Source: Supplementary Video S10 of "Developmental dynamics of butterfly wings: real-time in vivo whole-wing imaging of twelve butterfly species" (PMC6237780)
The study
The authors film whole wings inside living butterfly pupae of twelve species by time-lapse photography, to document how the wing tissue and its colour pattern develop and to compare species.

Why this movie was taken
It records the dorsal hindwing of one pupa of the large tree nymph, Idea leuconoe (Nymphalidae, Danainae), a species whose pupae are usually metallic gold. Soon after pupation the right forewing was lifted with forceps to expose the hindwing beneath it, and the wing surfaces were covered with transparent plastic wrap, which can give reflections. The lifted forewing often dies in this preparation; the hindwing is the intended subject. Single view of the whole pupa, ordinary colour photography with a digital camera; no stain or fluorescent marker, so colours are those of the animal. Recording began within 1 h of pupation, one image per minute; how densely the file samples these images is not stated. No clock or scale bar is visible in the two frames supplied.

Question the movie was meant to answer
How does the appearance of the exposed dorsal hindwing change during pupal life, and when and where does colour appear on it?

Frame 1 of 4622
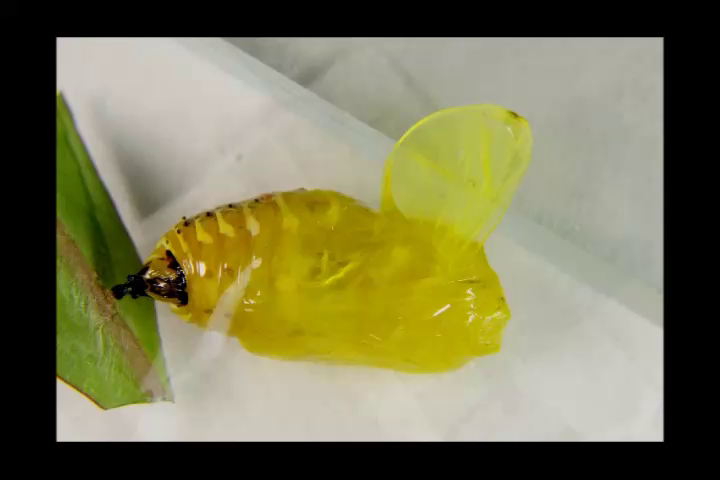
This is a freshly formed Idea leuconoe pupa, anchored to the leaf by its dark cremaster, with the abdomen nearest the leaf and the head and thorax at the far end. Each wing is a flattened sac: two epithelial sheets, with tracheae and haemolymph-filled channels between them, beneath newly secreted pupal cuticle. In other butterflies, epithelial precursors divide to form scale and socket cells, scales then grow out and build their cuticle, and visible pigment comes late. The adult pattern is specified well before it can be seen.

Normally the forewing hides the hindwing. Here it has been lifted and stands away from the thorax, so thin that its branching vein channels show through, and the dorsal hindwing lies exposed on the flank near its base. The movie asks when and where colour emerges there, and whether the exposed tissue can complete its development.

For now the hindwing shows no adult pattern, and its margin is hard to separate from the body. The yellow probably comes largely from pigmented haemolymph and fat body seen through soft, still translucent cuticle. The species' metallic gold, a reflection from layered cuticle in other danaine pupae, is not evident yet. The small dark mark at the forewing tip may be handling damage, but one frame cannot establish that.

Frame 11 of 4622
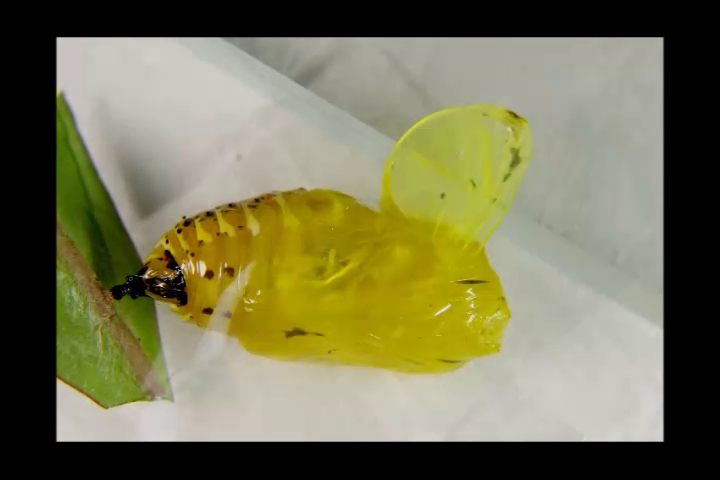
The pupa is tanning its new cuticle, and a prepatterned set of melanic marks is emerging. Paired spots on the abdominal segments, only faint at first, are now dark brown and repeat from segment to segment. A dark streak has appeared on the thorax, and a blotch on the left forewing case, which lies along the lower flank beyond the appendage cases. The lifted right forewing gains a similar patch along its leading edge near the tip, and a small dot inside the blade.

In other insects, hormones released around ecdysis trigger tanning: epidermal cells supply catecholamines, which cuticular oxidases turn into quinones and melanin. Local enzyme or precursor supply probably sets where these spots form.

This is the pupa's own pattern, not adult scale colour, and the exposed hindwing shows no clear marks. The corresponding patches on the two forewings suggest that most of the lifted wing's marks belong to this pattern; wound melanisation could still contribute at the very tip, where I suspected damage. Darkening in the forewing cuticle does not prove that its epithelium will survive.

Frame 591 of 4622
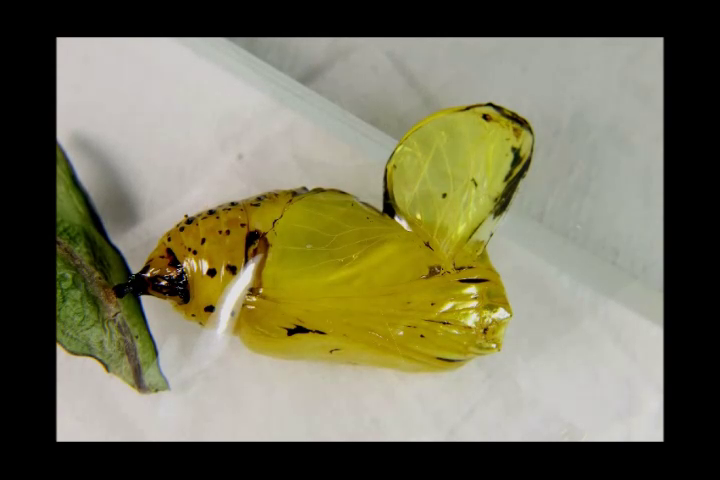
The hindwing is becoming readable as an organ: its broad blade now stands out from the flank, and pale, fine branches fan from its base toward the abdomen. These are probably tracheae, which become bright reflectors when gas replaces liquid in them. In other Lepidoptera, they run along the vein channels and supply the growing epithelium. Clearer overlying cuticle could also help reveal them. Similar branches sharpen in the lifted forewing, but do not prove its cells are alive.

Melanisation has meanwhile shifted to wing edges. A brown patch arises where the hindwing meets the abdomen, then blackens, and a thin dark line follows the nearby margin. The forewing rim darkens progressively, well beyond its early marks, so wound or drying responses now seem likely alongside normal patterning. Abdominal spots change little after early deepening, while the pale segmental bands fade as cuticle tans.

The head and thorax gleam more, perhaps the start of metallic reflection. No adult scale colour is visible on the hindwing.

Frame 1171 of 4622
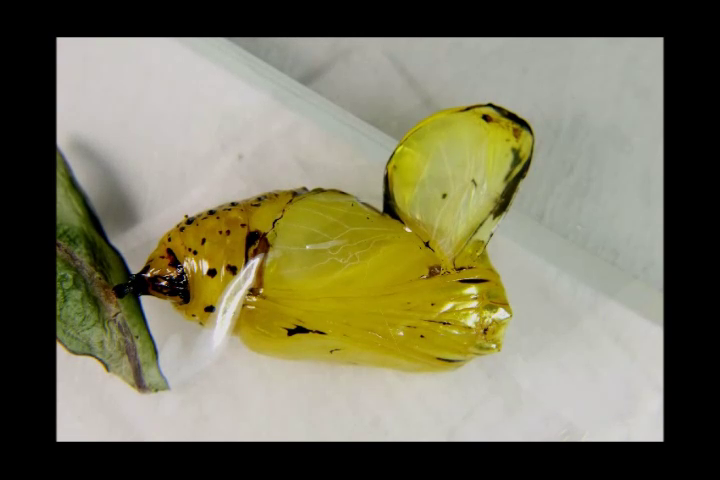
The hindwing is losing its yellow transparency and turning milky. The change begins about halfway through this interval in the outer part of the blade, toward the abdomen, and strengthens to the end, with a whitish boundary against the yellow flank, while the base stays clear yellow. In the butterfly Junonia, the transparent pupal wing turns slightly grey-white as its epithelial cells line up in rows, around when scale growth begins (PMC3931798), so similar ordering and thickening may be making the tissue scatter more light here. Loss of yellow haemolymph from between the two sheets could look much the same. Single cells are not resolved, and this is not yet pigment.

The hindwing's branches whiten and stand out along their length, some visibly winding, which supports gas-filled tracheae. In a lycaenid, tracheae slacken when the wing epithelia shrink back from the margin (PMC8320941), so their waviness may show tissue starting to move around them.

The lifted forewing also pales centrally while its rim deepens in yellow, suggesting that haemolymph has been redistributed toward the edge or the tissue has retracted; living development and degeneration remain hard to tell apart there. The melanic marks are almost unchanged, so cuticle tanning is largely finished.

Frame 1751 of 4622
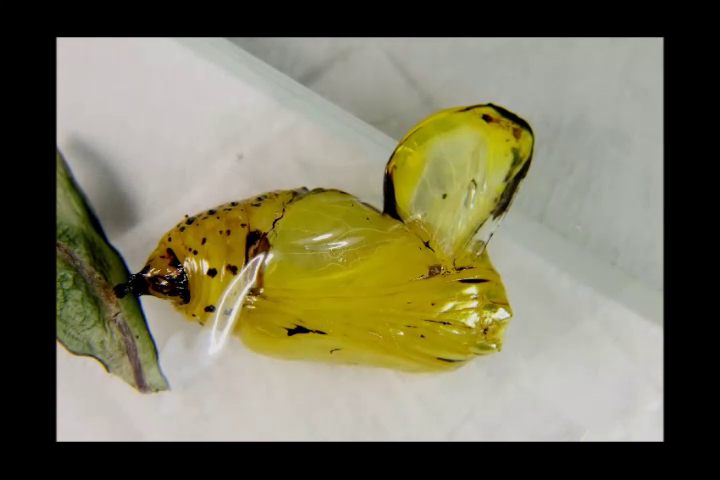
The hindwing's milkiness peaks and then begins to collapse, without any pigment forming. The outer blade is palest around the middle of this interval, then turns yellow again over its last hundred or so frames, first on the side toward the back and then farther down the blade. The winding tracheae draw into a tighter tangle meanwhile, and the crisp outer branches lose contrast late. A milkiness that passes this quickly does not fit steady scale growth. In a lycaenid, the wing epithelia shrink in from the pupal margin and later expand again, first slackening and then stretching the tracheae (PMC8320941), and the intact forewing of another pupa of this species, filmed in the same study, shows an edge moving in and then back out at similar frame numbers. So the hindwing is probably adjusting its outline while yellow haemolymph shifts around and between its sheets. Growing glare hides part of the blade.

In the lifted forewing the pale centre shrinks inward and becomes sharply bounded, while yellow fluid, probably haemolymph, fills a wider rim. This too resembles marginal withdrawal, so its tissue may still be alive, although the retreat is broad and uneven and degeneration could look the same. Melanic marks hold steady.

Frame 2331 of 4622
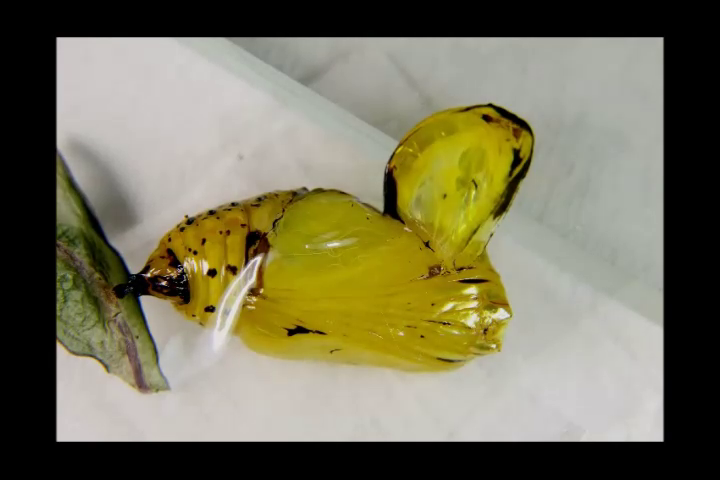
Yellow fluid, probably haemolymph, surges back into the exposed wings in two abrupt steps. In the first, a little over a quarter of the way through this interval, the lifted forewing's tip and base turn yellow within about 16 frames while its centre stays paler. It clears again slightly, and about two thirds of the way through a second surge fills the outer edge and most of the centre within about 50 frames, leaving only small clear islands. The hindwing yellows slightly at the same two moments. Filling of both wings together points to a change in body pressure or circulation driving haemolymph through the wing bases, more than to a slow local leak. The pale forewing centre was therefore at least partly a fluid-poor space, and this wing is still open to the body cavity. Fluid crossing the blade without following vein channels suggests that its two sheets are poorly bonded; rounded pockets in the centre yellow later, perhaps where they adhere or separate unevenly.

The hindwing's remaining milkiness goes early in the interval, and its tracheal tangle fades to a few faint threads, hidden by fluid or thickening epithelium, or losing gas. No scale pigment is visible; melanic cuticle marks are unchanged.

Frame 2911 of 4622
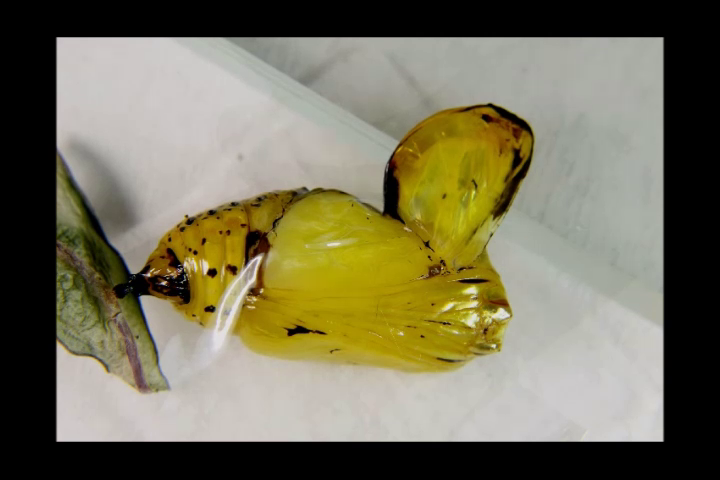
The hindwing is turning opaque again, this time as a smooth cream layer rather than a milky film crossed by tracheae. The paling starts soon after this interval opens, is fastest through its middle and has levelled off by the end; it is strongest in the part toward the abdomen, while the base stays yellower. The blade now contrasts with the yellow flank below, and the last winding threads are gone. Probably the dorsal epithelium is scattering more light and masking the haemolymph beneath. In other butterflies, a semitransparent stage in which scales grow is followed by a quieter white-tissue stage before colour appears (PMC8320941), so growing, still unpigmented scales are now a stronger candidate, though fat body or cell debris behind the blade could look similar. The earlier loss of milkiness was therefore temporary. No adult pigment is visible.

The lifted forewing diverges: its fluid deepens to amber and brown spreads inward from the blackened rim, while the clear central pockets become less distinct. This fits phenoloxidase-driven browning of stagnant haemolymph in failing tissue. The cuticular spots hold steady.

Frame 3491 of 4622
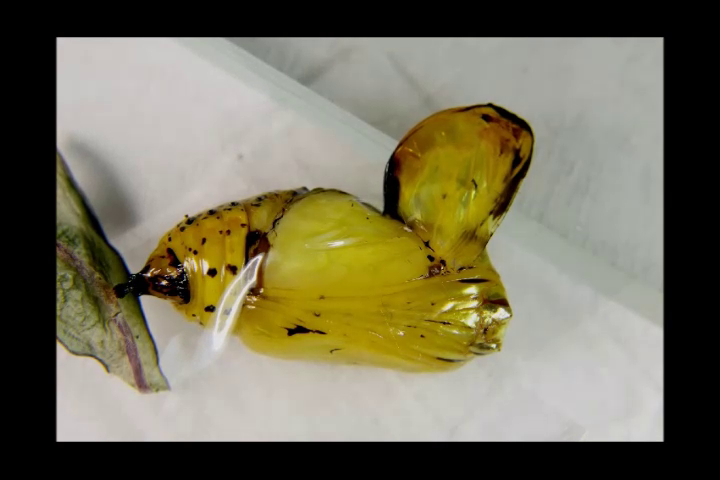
The hindwing is still in a prolonged opaque phase before visible pigmentation. Its blade becomes slightly paler and more evenly cream, gradually and mainly toward the abdomen, while the flank beside it deepens toward golden yellow, so the contrast between them grows. Because the cream layer persists and the tracheae stay hidden, this fits steady scale growth and cuticle deposition better than the earlier, reversible milkiness. Dying, opaque tissue could look similar, and single scales are not resolved.

The lifted forewing keeps failing. Its fluid turns a deeper amber, and a new brown smudge appears near its hinge around the middle of the interval, then darkens into streaks running along the blade. Phenoloxidase is probably melanising trapped haemolymph or damaged tissue there, perhaps sealing the wing off from the thorax. This darkening comes long after cuticle tanning ended and the abdominal spots do not change, so it is unlikely to be normal pupal patterning.

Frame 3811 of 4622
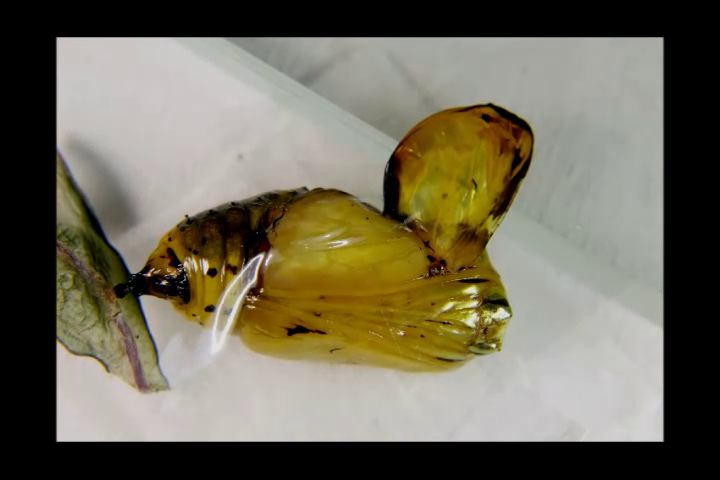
The pupa has begun to darken beyond its pupal marks, and here the abdomen leads. From roughly a quarter into this interval a diffuse grey-brown cast appears along the back of the abdomen, first in segments near the wings and then toward the cremaster, with paler joints between segments, while the flank stays yellow. The old pupal spots keep their places within it, so the new pigment is probably melanin in adult cuticle or scales forming beneath the pupal shell, and its dorsal, segmental layout fits the adult. But in an unoperated pupa of this species, filmed from the other side in the same study, the wing blackened while the visible abdomen was still yellow. This order may therefore be individual or follow from the operation, and injury-related browning of the abdomen is not excluded.

The hindwing follows some 150 frames later: its cream-yellow warms to buff, first along the edges toward the abdomen and lower flank, then across most of the blade, leaving a yellower centre. The unoperated wing also turned orange-buff just before its black markings formed, which favours early scale tanning or pigment here over failing tissue. No black adult markings are visible there yet. The lifted forewing gains only slight darkening near its hinge, without any adult pattern.

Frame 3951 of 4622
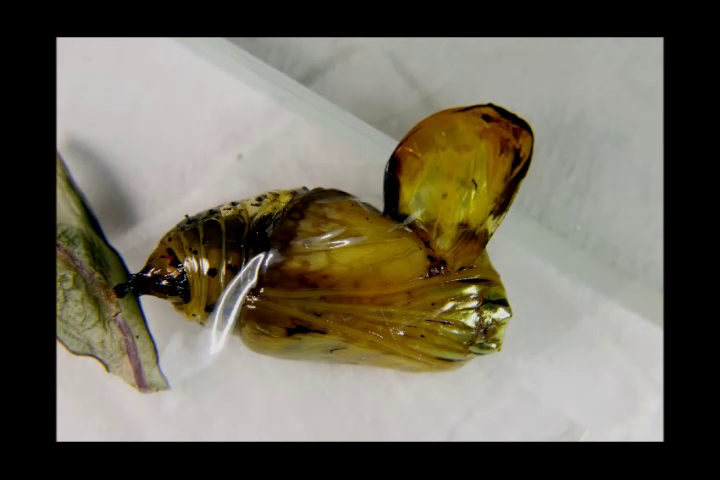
The hindwing is now making its adult pattern. The diffuse buff along its edge toward the abdomen deepens to brown, then resolves late in the interval into a scalloped dark band with paler patches, while darker blotches form toward the lower flank. The centre and base stay yellow. This regional order favours melanin synthesis in maturing scales over the general browning or tissue failure I left open. Adults of this species have dark wing margins enclosing pale spots; scale cells probably differ in melanin-enzyme activity or precursor supply, so neighbouring areas darken differently.

The adult abdomen also seems to be separating from its pupal shell. From about mid-interval a clear yellow zone opens along the back nearest the wings and extends toward the cremaster, with the old spots still on the shell above darkening tissue and pale segmental lines. Resorption of moulting fluid, leaving a gap, probably explains this. The lifted forewing browns slightly more but forms no comparable pattern.

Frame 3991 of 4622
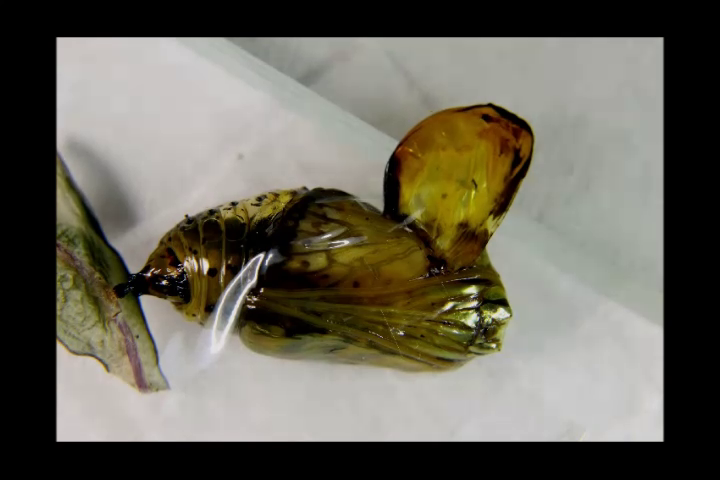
The hindwing is now filling in its adult pattern: melanin deepens steadily in the areas already chosen, and the veins are drawn in. The scalloped band along its outer edge goes from brown to nearly black while the pale patches within it stay lighter, and isolated spots inside the blade sharpen. Thin dark lines appear along the vein courses and lengthen toward the base, outlining yellow compartments. Adults of this species have black veins and spots on a pale ground, so this strongly supports patterned scale maturation. Vein-associated scales probably start melanin synthesis slightly later than marginal ones, although enzyme and precursor supply could differ too. The base and centre remain the palest areas.

The covered left forewing joins in: beyond the appendage cases its tip darkens around a pale spot and swallows the pupal blotch there. Long streaks between the two wings, probably developing legs, antennae and proboscis under their cases, turn from amber to dark olive. An exposed and an unlifted wing darkening together suggest a body-wide hormonal schedule, not a response to exposure. The lifted forewing's blade barely changes, though its hinge browns further, and it forms no pattern, consistent with dead tissue.

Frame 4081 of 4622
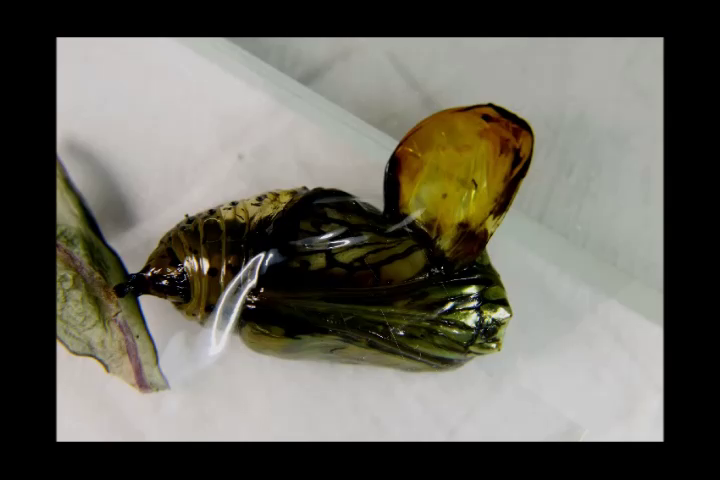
The hindwing is completing its adult pattern, as melanin thickens the vein lines into a connected black network. Fine brown threads along the veins broaden and blacken quickly in the first half of the interval, then more slowly. Their cross-links close off pale compartments, so rows of scales flanking each vein are probably melanising together. The scalloped outer band becomes nearly solid black, and the brown strip beside the lower flank darkens until its isolated spot is hard to distinguish, leaving only reddish-brown patches.

The compartments between veins lose their amber cast and dim by about a third or more, yet stay far paler than the veins, which go almost fully black. Their scales probably follow a different programme, scattering light from largely unmelanised cuticle, as the adult's pale ground would require; pigment in the ventral surface and body behind them could supply some of the dimming. Such sharp borders argue against leaking pigment or general decay.

The flank appendages also darken from olive toward black, keeping pace with the wing. The lifted forewing's hinge turns nearly black, but its blade remains amber and patternless, while the exposed hindwing has clearly retained its patterning ability.

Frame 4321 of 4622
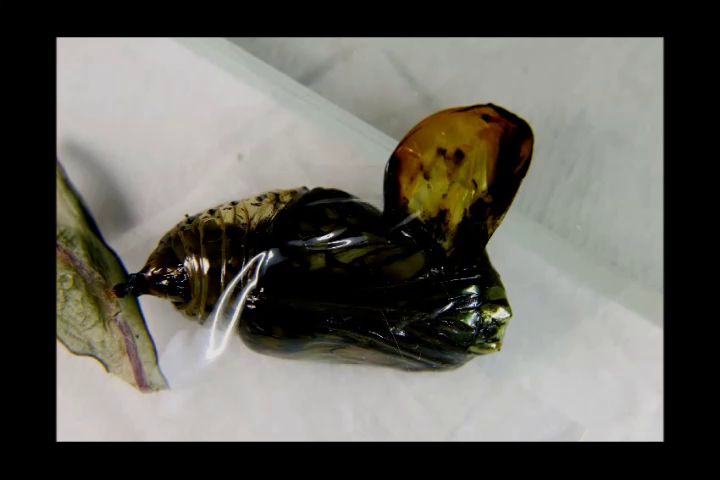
The pupa keeps darkening after its adult pattern is in place. The hindwing's black network keeps its layout, but the pale compartments lose a further third to half of their brightness, and a narrow one near the base merges with the veins. The covered left forewing's pale areas dim as well, mostly late, so this is not confined to the exposed wing. The appendage cases blacken, and the metallic gleam, now mainly on the head, begins to shrink. In an unoperated pupa of this species filmed in the same study, thorax and head also blackened and the gold went soon after the wing pattern formed, but its yellow compartments kept most of their brightness. So the blackening body is probably normal late adult tanning, whereas the dimming compartments go beyond it. Their scales may be masked by darkening fluid, or by the pigmented ventral surface and body behind; browning of failing tissue is also plausible.

The lifted forewing changes late and abruptly. Dark blotches appear and enlarge in its centre, black spreads along the edge toward the head, and the hinge stain extends outward. These irregular patches ignore the veins, so phenoloxidase is probably melanising trapped haemolymph or dead tissue, with microbes a possible trigger. A delayed, distorted adult pattern is less likely. No eclosion is visible.

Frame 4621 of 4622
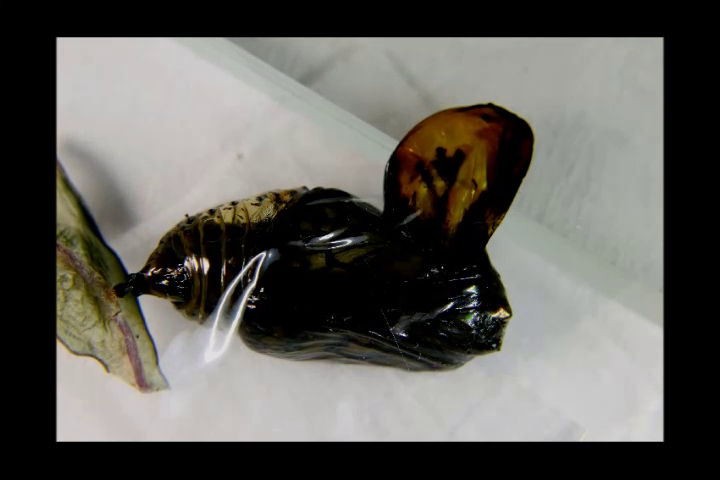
The pupa ends the movie still darkening, without eclosion. In the hindwing the loss is graded from the hinge outward: the compartment nearest the hinge falls to about half its brightness by mid-interval and almost to nothing by the end, while a patch farther out hardly changes and survives as olive within the black network. The covered left forewing's pale areas also dim by about a third. Because the change crosses earlier pattern borders and reaches both wings, darkening fluid or failing tissue now seems likelier than scale maturation, though no frame dates death. The still-clear shell along the abdomen's back argues against a simple exposure change.

The greenish gleam fades early from the thorax and shrinks to a small area of the head. An unoperated pupa of this species lost its gold as its head blackened beneath the shell, so maturing adult tissue is enough to explain this; drying or detachment beneath the reflecting cuticle could add to it. The film of that pupa also stops before emergence, so the lack of eclosion alone does not show death.

In the lifted forewing, central blotches enlarge and merge and black advances from the hinge, fastest early, consistent with continuing melanisation of dead tissue. The hindwing thus made a recognisable adult pattern, but its completion as a functional wing remains unshown.

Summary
A butterfly wing is a two-layered epithelial sac whose scale cells grow and then pigment according to a prepattern. This pupa first tanned its own cuticle, its dark spots emerging by frame 11. The hindwing's probable tracheae sharpened by 591; the outer blade turned milky from about 850, peaked near 1440 and was yellow again by about 1825. Two abrupt surges of yellow fluid (about 1910 and 2160) then entered the lifted forewing, with smaller matching steps in the hindwing. A lasting cream phase followed, mostly established between 2400 and 2790, probably as unpigmented scales matured. Adult colour came late and fast: the abdomen darkened from about 3570 and the hindwing warmed to buff from about 3730, a scalloped brown marginal band resolved by 3951, spots and vein lines by 3991, and a connected black network by 4081. The covered left forewing patterned alongside. Darkening then crossed pattern borders and nearly erased some pale compartments; no eclosion followed. The lifted forewing browned irregularly without an adult pattern, probably as dead tissue. Times are frame numbers because sampling is unstated; at one frame per minute the movie would span only 3.2 days, whereas most butterflies studied by this group spend about 10,000 minutes as pupae (PMC8320941), so the file probably skips images.

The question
The movie answers this partly: well for the order and place of dark pigment, poorly for cell events and final colour. The exposed hindwing goes from clear yellow (frame 1) through a passing milky state with visible branches (1171 to 1633) and back to yellow (1825), then to opaque cream (2790 to 3700), without adult pigment for roughly the first four-fifths of the movie. Colour starts as buff along the edges toward the abdomen and lower flank (by 3811), becomes a brown scalloped band (3951), then spreads as spots and vein lines toward the base (3991, 4081), leaving dimmer but still paler compartments. By 4621 general darkening hides much of the pattern. An unoperated pupa in the same study shows a similar buff stage, then dark marks that begin in the outer part of the wing, so this sequence is probably normal. Real elapsed time, single scales, and whether the wing finished normally are not shown.

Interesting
1. The hindwing's milkiness is reversible (about 850 to 1825) before the lasting cream phase. It overlaps, in frame number, an inward then outward movement of an edge near the margin in the unoperated pupa's forewing, so it could mark the epithelium's marginal adjustment and the haemolymph shifts that go with it, before scales are mature. I am sure of the optical change but unsure of its cause. Optical coherence tomography, or sectioned and stained wings at matched stages, would test this.

2. Hindwing, covered left forewing and flank appendages darken nearly together (3811 to 4081), while the lifted forewing does not join. A shared hormonal schedule, probably falling ecdysteroid, could require living tissue to respond. The abdomen started earlier here but later than the wing in the unoperated pupa, so its order is not fixed or was disturbed by the operation. I am moderately sure of the synchrony and less sure of the mechanism. Ecdysteroid injection just before pigmentation should delay all responding tissues; a viability dye would check the forewing.

3. The late darkening crosses the finished pattern (4321 to 4621), most strongly near the hinge, and also dims the left forewing. The unoperated pupa blackened and lost its gold too, yet kept its yellow compartments visible, so loss of the gleam is probably normal but loss of the compartments is not. Death, darkening fluid or pigmented tissue beneath could explain it; I am unsure which. Several unlifted controls, heartbeat recording and dissection of the hindwing would separate these.

